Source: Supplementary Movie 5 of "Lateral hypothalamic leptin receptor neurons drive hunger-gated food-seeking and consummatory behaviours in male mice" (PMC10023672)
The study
The authors record and manipulate leptin-receptor (LepR) neurons of the lateral hypothalamus (LH) in male mice, and ask how they relate to seeking and consuming food.

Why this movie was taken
It pairs behaviour with single-cell calcium imaging. A fasted LepR-Cre mouse expresses GCaMP6s (calcium sensor) in LH LepR neurons, imaged through an implanted GRIN lens with a head-mounted micro-endoscope. The mouse leaves a shelter in a 30 cm square chamber with 6 cm corridors and goes to a food zone. It was trained with occasional foot shocks; test trials have none. After a title card come a food trial (movie time 0:04-0:27) and a no-food trial (0:27-0:50). Layout, from the no-food frame: left, two camera views of the chamber; upper right, map of active cells, colour intensity showing activity; lower right, activity traces with a behaviour bar, a dashed line at food zone entry, and scale marks 0.1 and 1 s. Green and magenta are the authors' own cell groups, as are the printed group names. Playback speed and spatial scale are not given.

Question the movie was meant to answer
When is each cell group active relative to the mouse's behaviour, and does this differ with and without food?

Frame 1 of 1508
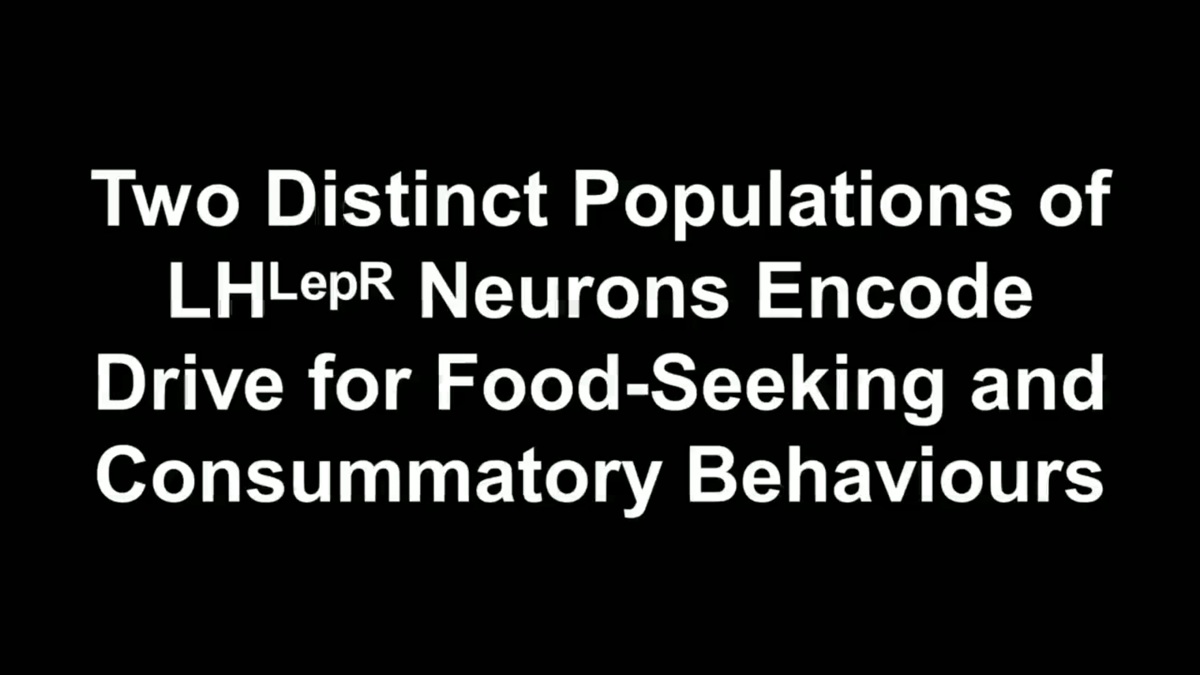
Leptin-receptor neurons of the lateral hypothalamus sit where the body's energy state meets motivated behaviour. Fat tissue secretes leptin, fasting lowers it, and these mostly GABAergic cells, known from other work to influence midbrain dopamine circuits, can adjust how hard an animal works for food. In this fasted mouse, hunger should favour leaving the shelter, while the memory of occasional foot shocks should favour staying, so the trip to the food zone probably reflects a contest between need and perceived risk.

Spiking opens voltage-gated calcium channels, and GCaMP6s brightens as calcium binds it, so each cell's signal stands in for its recent firing. The sensor rises over some hundreds of milliseconds and decays more slowly, which will blur onsets and make activity appear to outlast the spikes.

The experiment asks whether some cells fire during approach and others during eating. The no-food trial is the key test: seeking-related activity should survive without food, whereas consumption-related activity should weaken or vanish.

No mouse or neuron is visible yet. The title card states the authors' conclusion, two distinct populations encoding seeking drive and consumption, which remains a claim to check; recording alone can show timing but not that either group drives behaviour.

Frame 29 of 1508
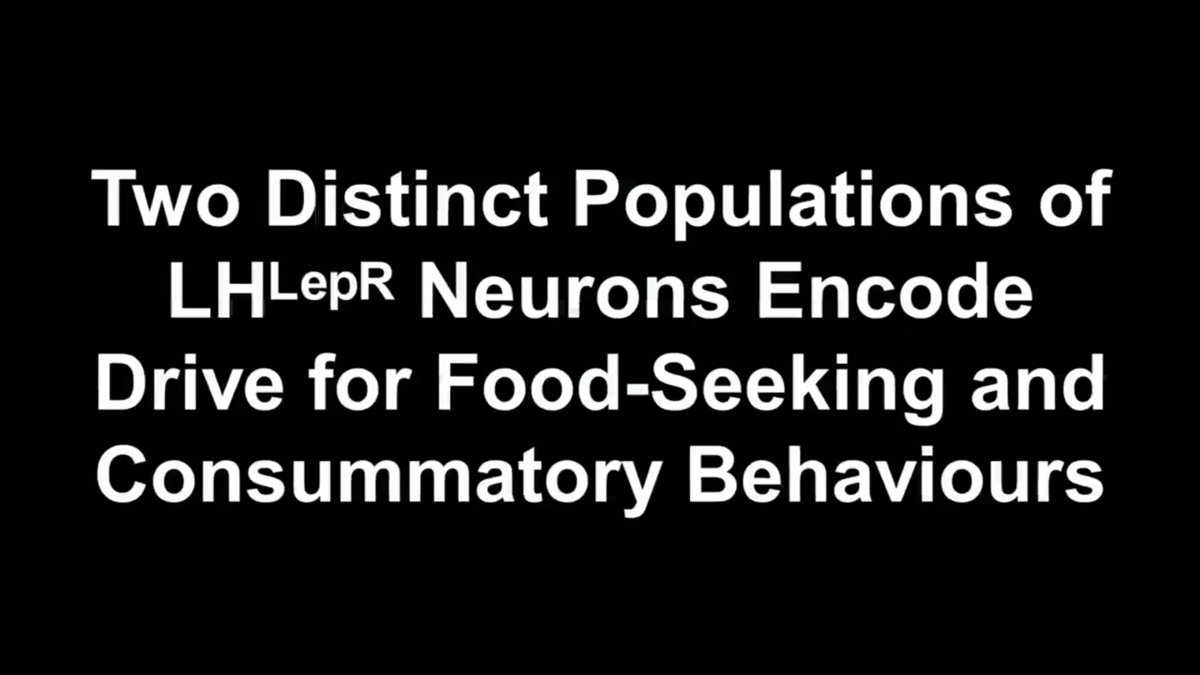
The LepR neurons and the mouse are still out of view; the title card has simply stayed up, so this interval says nothing yet about when either cell group fires, and the seeking and consumption labels remain the authors' claim.

The claim does set a demand on the recordings to come. "Distinct populations" means that individual neurons keep to one phase of the behaviour, rather than every cell rising together as the mouse becomes aroused or starts to run. Entry into the food zone is the useful dividing point: a seeking cell should be active before it, while the mouse is travelling, and a consumption cell after it, once food is in the mouth. Running speed, food odour and expectation of shock also change along that route, so timing alone will probably not separate them from seeking drive.

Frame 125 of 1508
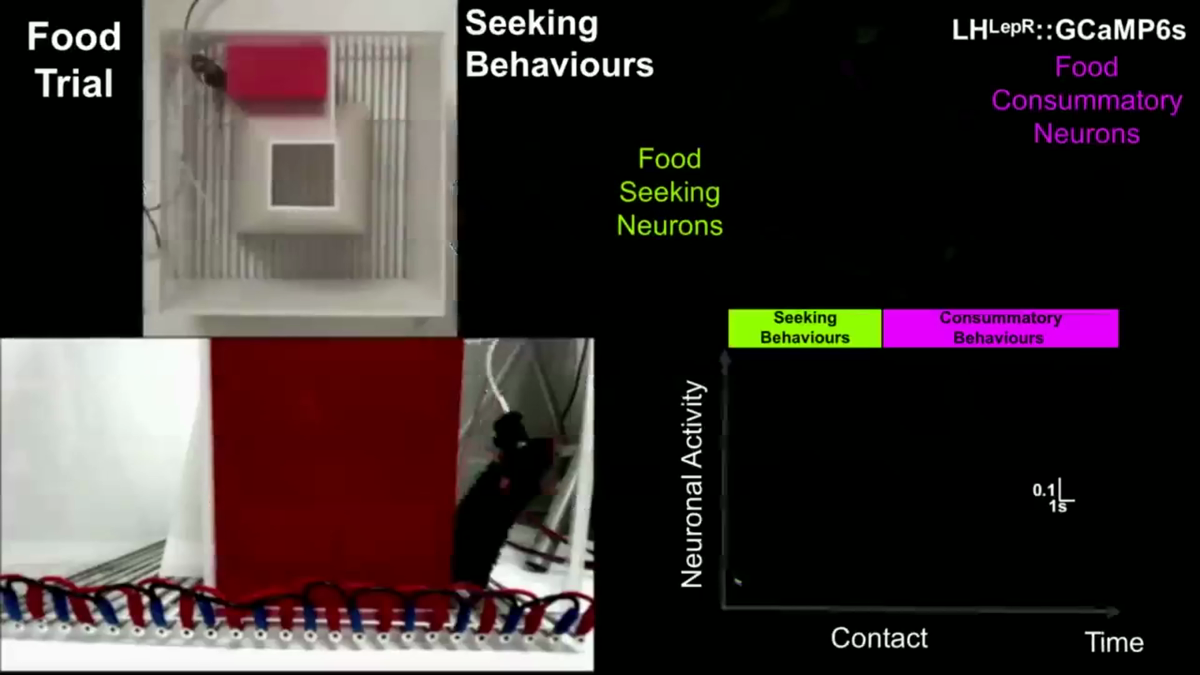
The fasted mouse is already out in the corridor, and its LepR neurons are close to their resting signal. It stands upright against the side of the opaque box, probably the shelter, with its head raised under the microscope cable. This posture fits pausing to sample odour or assess risk before committing to the route, though the authors score it as seeking.

Only a few very faint cells show in the activity map, and the trace has barely begun. So being outside, hungry and alert does not by itself come with strong firing across the imaged cells here, although a fade-in at the start of the clip could hide weak activity.

By the time scale, seeking should last roughly ten seconds before contact with food. That is several times the decay of GCaMP6s, so sensor blur alone should not merge the two phases. Since the groups were named beforehand, the test is when each cell rises.

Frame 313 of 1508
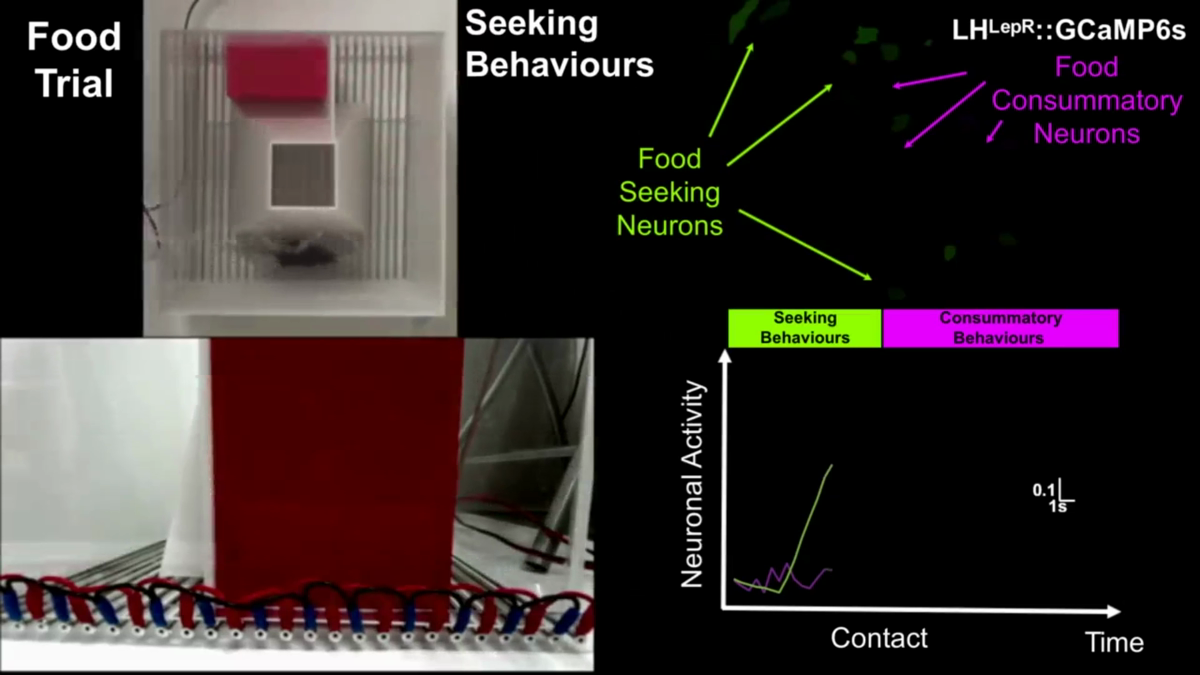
The seeking group switches on as the mouse commits to the trip. First the animal draws back almost out of sight at the box, supporting its identity as the shelter, so the earlier upright pause was not yet the departure. During this hesitation the seeking trace drifts slightly down. It turns upward as the mouse reappears at the shelter's edge, about a second before the run begins, then climbs by nearly 0.6 units over roughly 3.5 seconds as the mouse runs down the corridor and turns the corner, while several seeking cells brighten in the map.

A climb this long outlasts the sensor's own rise, so it probably reflects sustained or increasing firing, perhaps with more cells joining. The consummatory trace only fluctuates by about 0.1 near baseline, which argues against brain motion or general arousal lifting every cell together. The seeking rise precedes contact, so eating cannot cause it, and its head start argues against running as the trigger, although running may add to the later climb. Food expectation fits, but so does leaving cover: in other work LH LepR neurons are on average more active in the exposed arms of a maze than in the enclosed ones (PMC12586148).

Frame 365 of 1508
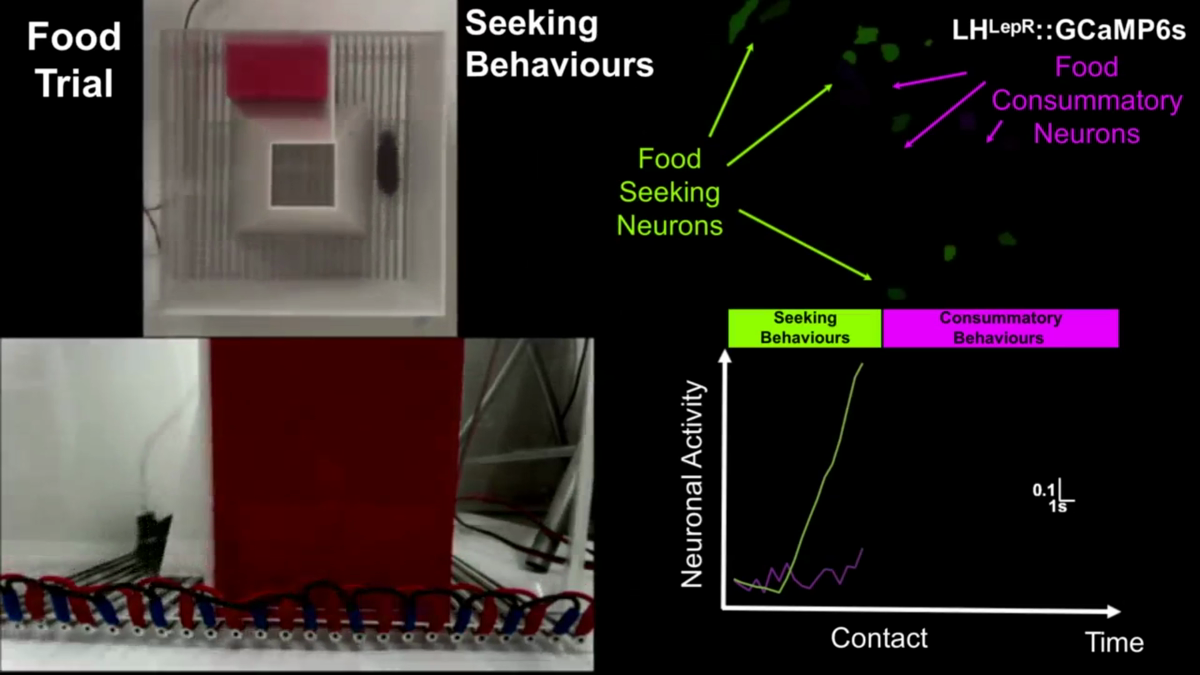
The seeking neurons keep gaining activity as the mouse nears the end of its route. Their trace climbs another 0.5 units or so in about two seconds, at least as steeply as before, and the same scattered cells brighten together in the map, so the rise is shared rather than carried by one cell. Meanwhile the mouse rounds a second corner and runs up the last visible corridor, still scored as seeking.

GCaMP6s would level off within seconds of a brief burst at departure, so the continued climb suggests sustained or growing firing, probably tracking proximity, expectation of food or effort. Speed alone fits less well: the mouse barely advances at first, yet the signal rises, though that pause is too short against sensor lag to exclude locomotion.

The consummatory trace ticks up about 0.15 from its last trough and one or two of its cells become faintly visible. This barely exceeds earlier fluctuations, so it could be noise or early anticipation before contact.

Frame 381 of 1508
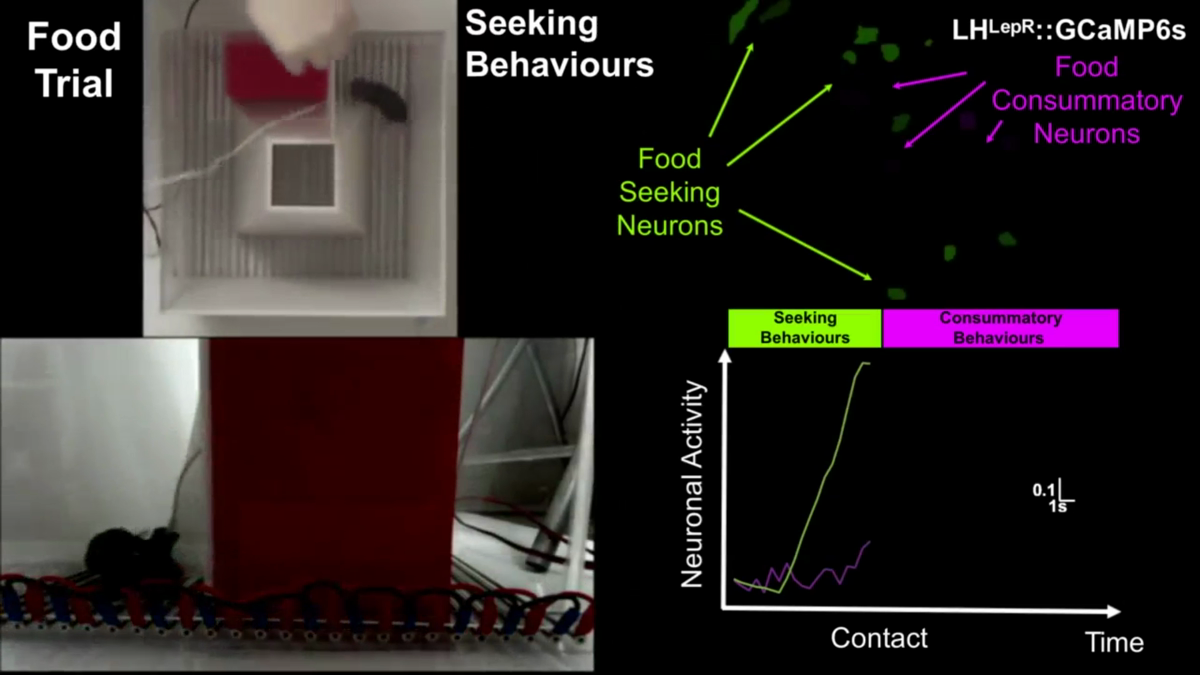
The seeking neurons stop climbing and hold a high level as the mouse turns the corner beside the box, just before the scored contact. Their trace goes flat for roughly half a second, while the same cells stay bright in the map. With GCaMP6s, a flat signal does not mean silence: calcium entry must roughly match clearance, so firing has probably stopped increasing but continues. The sensor nearing its ceiling, or one noisy sample, could also flatten it.

The mouse swings from running up the corridor toward the side camera to a low, sideways stance with its head toward the box, so the levelling accompanies arrival and a turn. A hand also appears above the box, perhaps to manage the cable; it could divert attention, so this pause need not reflect food proximity.

The consummatory trace gains only about 0.03 more, and its cells stay barely visible. Any anticipation before contact is therefore still small beside the seeking response.

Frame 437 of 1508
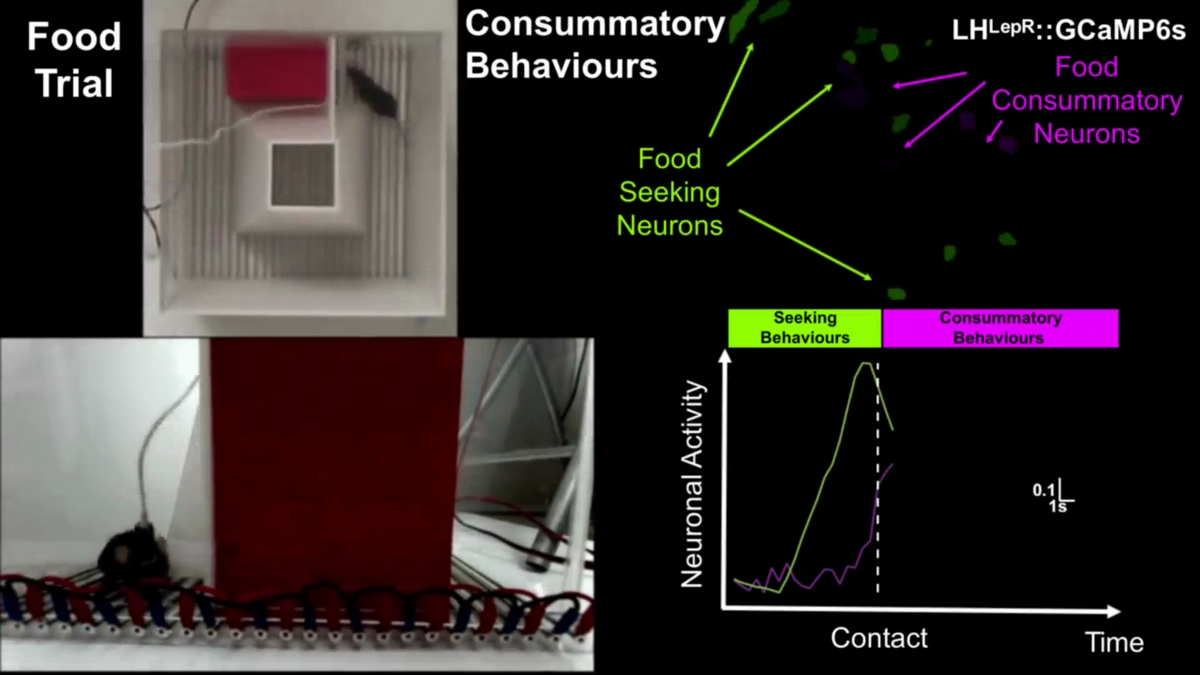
The LepR neurons hand over from one group to the other as the mouse reaches the food zone. The consummatory trace rises by nearly 0.4, with several of its cells now faintly visible, while the seeking trace turns down and loses about 0.3 in roughly 1.5 seconds. These opposite movements argue against a shared cause such as arousal or brain motion.

The consummatory rise is steepest just before the dashed line and slows after it. Because GCaMP6s lags spiking, those cells probably began firing before scored contact, perhaps to food odour, sight or the first reach. The hand, still over the box then, is another possible trigger.

Seeking cells remain visible in the map, as expected if firing has dropped but calcium is still clearing. The mouse has also stopped travelling and hunches with its head low, so ending locomotion could explain their decline as well as reaching food. Actual biting is not resolved, nor does this show one group inhibiting the other.

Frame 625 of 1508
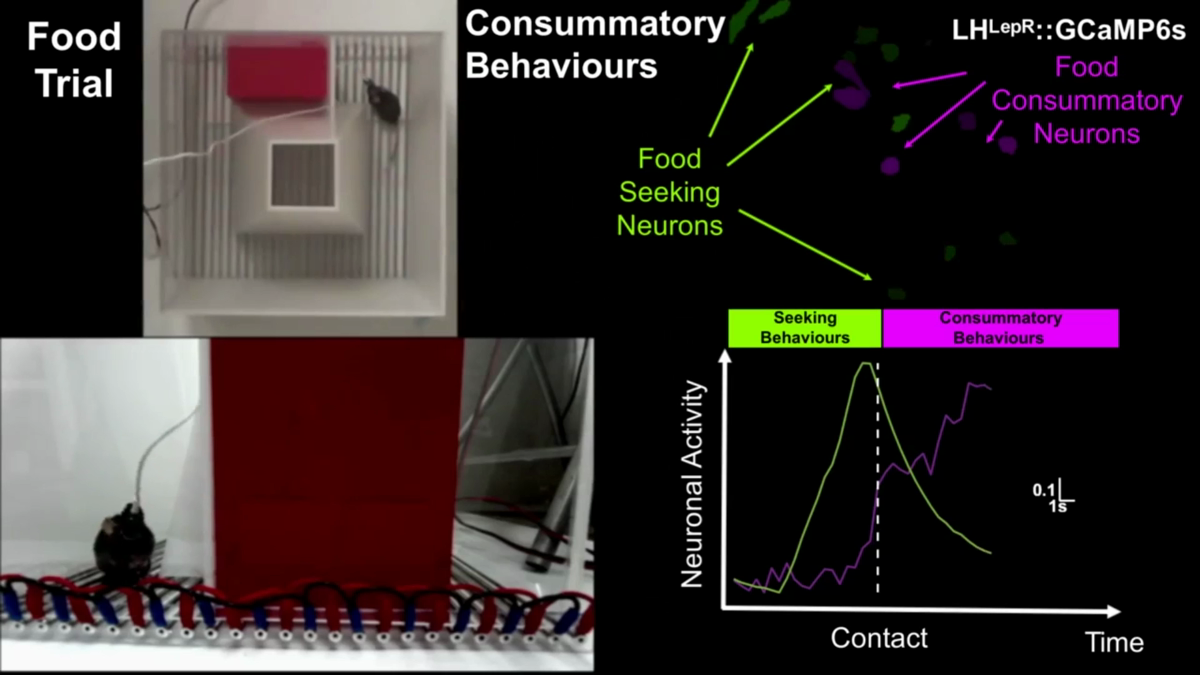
The LepR population shifts toward the consummatory group while the mouse stays put at the food site. After contact these cells hold roughly level for two to three seconds, then climb about 0.35 more in steps before flattening. One cell not evident at contact becomes distinct partway through and others brighten, so the later rise probably combines growing firing with staggered recruitment. The mouse crouches facing the camera with its snout bent down to its pale forepaws, the pose of a mouse holding food to its mouth, though single bites are not resolved. Because it no longer travels and no hand is in view, neither locomotion nor the hand readily explains this second rise.

The seeking trace loses a little over 0.5 in about six seconds, halving roughly every three. That is slower than GCaMP6s usually clears after brief firing, so some cells probably taper rather than stop together. The map shows more variety than this average: most seeking cells dim and one goes dark within about four seconds of contact before partly returning, but two others become brighter than they were during the approach. The seeking label therefore does not describe every cell's activity during the meal. Stopping, food contact or falling seeking drive could each cause the average decline.

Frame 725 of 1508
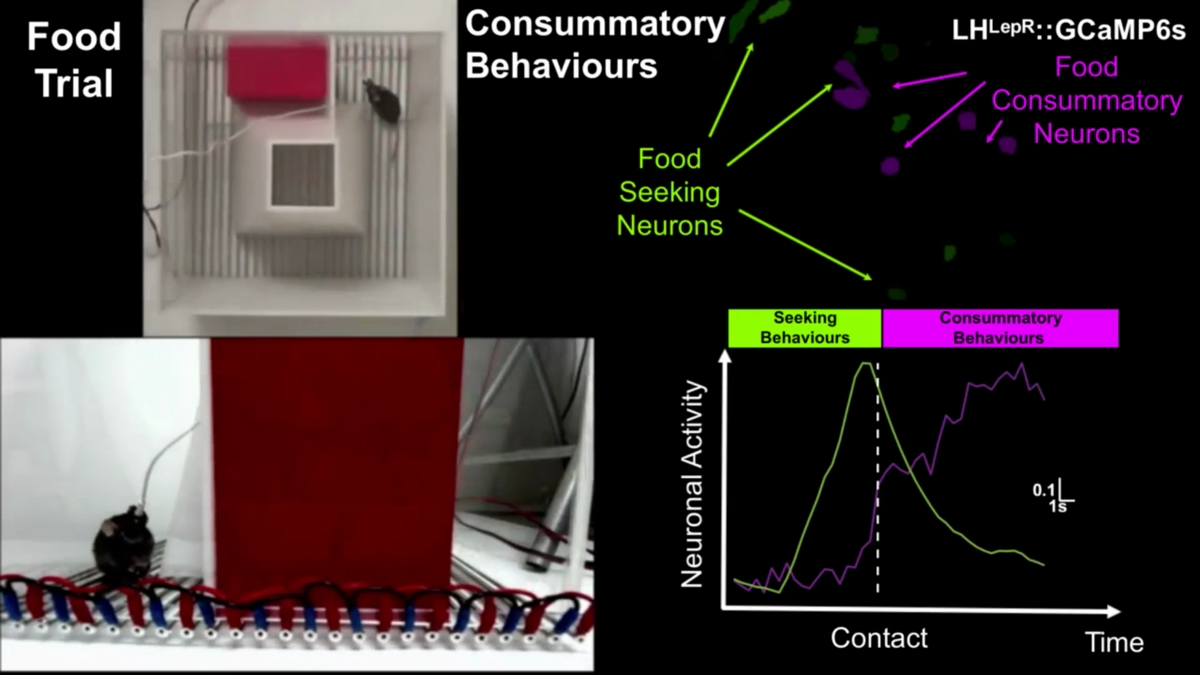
The consummatory neurons reach a plateau while the mouse remains crouched at the food site, moving little apart from small shifts of posture. Their trace rises by another 0.1 or so, wavers, then loses about 0.15, still far above its pre-contact level. One of these cells roughly doubles in brightness while the others stay visible, so this probably reflects continued firing that varies from cell to cell. The dips could follow pauses between bites or chewing bouts, but single bites are not resolved. One late drop is too short to signal satiety.

The seeking trace holds nearly flat for about a second, then slips by roughly 0.06, ending a little above its starting level. Its cells diverge beneath this average. One brightens to its highest level of the trial as a neighbour dims, and another that had gone dark soon after contact regains more than half its approach brightness. A few seeking cells are thus probably active during the meal, and not simply clearing calcium.

Both traces peak at the same height and each spans about 1.0 on the scale, which suggests each was scaled to its own range. Their heights can therefore be compared over time but not between groups.

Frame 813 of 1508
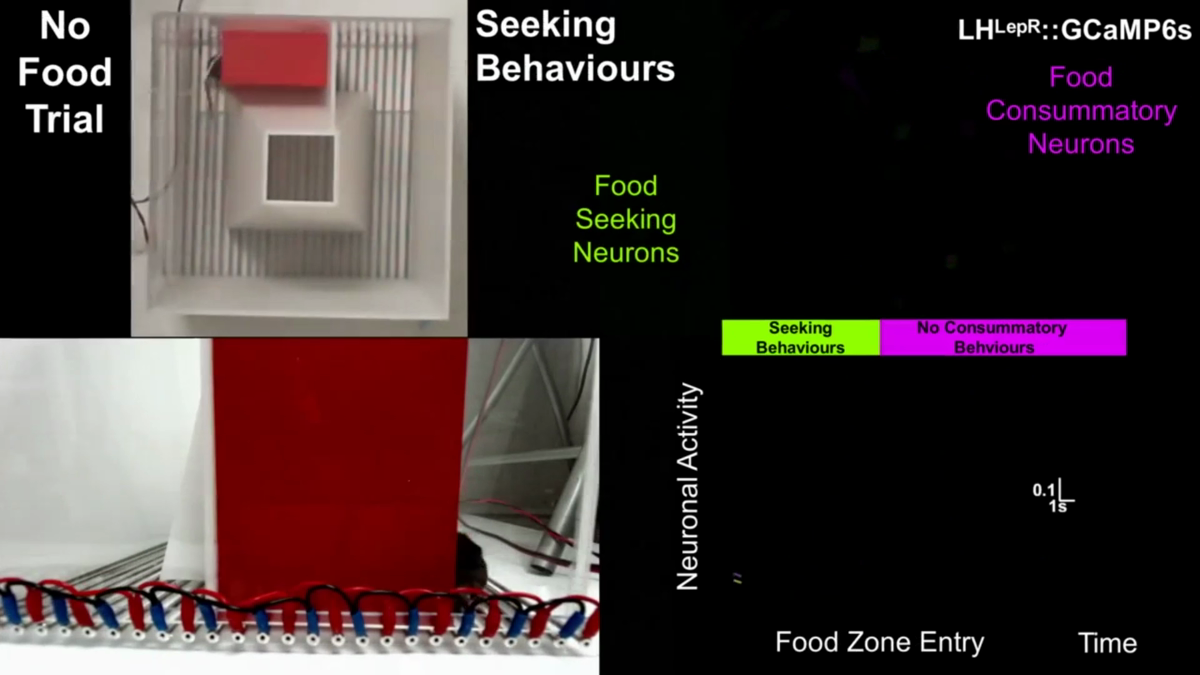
The consummatory neurons remain engaged to the end of the food trial: their trace dips further, then recovers much of the loss while the mouse stays crouched at the food site. That rebound fits firing that fluctuates during a continuing meal, and argues that the late drop was not the onset of satiety. The seeking trace stays low and nearly flat, so the group as a whole does not re-engage while the mouse remains there. One of its cells does: having gone dark after contact, it is back above four-fifths of its approach brightness, so a flat average can hide a cell that is active while travelling and again while probably eating.

The movie then cuts to the no-food trial, so the fall in both groups is a new start rather than a decay we watched. The mouse is mostly hidden at the shelter's edge, already scored as seeking, and its LepR neurons start near baseline, with only a few cells barely visible, though a fade-in may dim them.

If learned expectation drives the seeking cells, they should climb again on this trip. A consummatory rise at food zone entry would instead implicate arrival or anticipation, since eating is impossible.

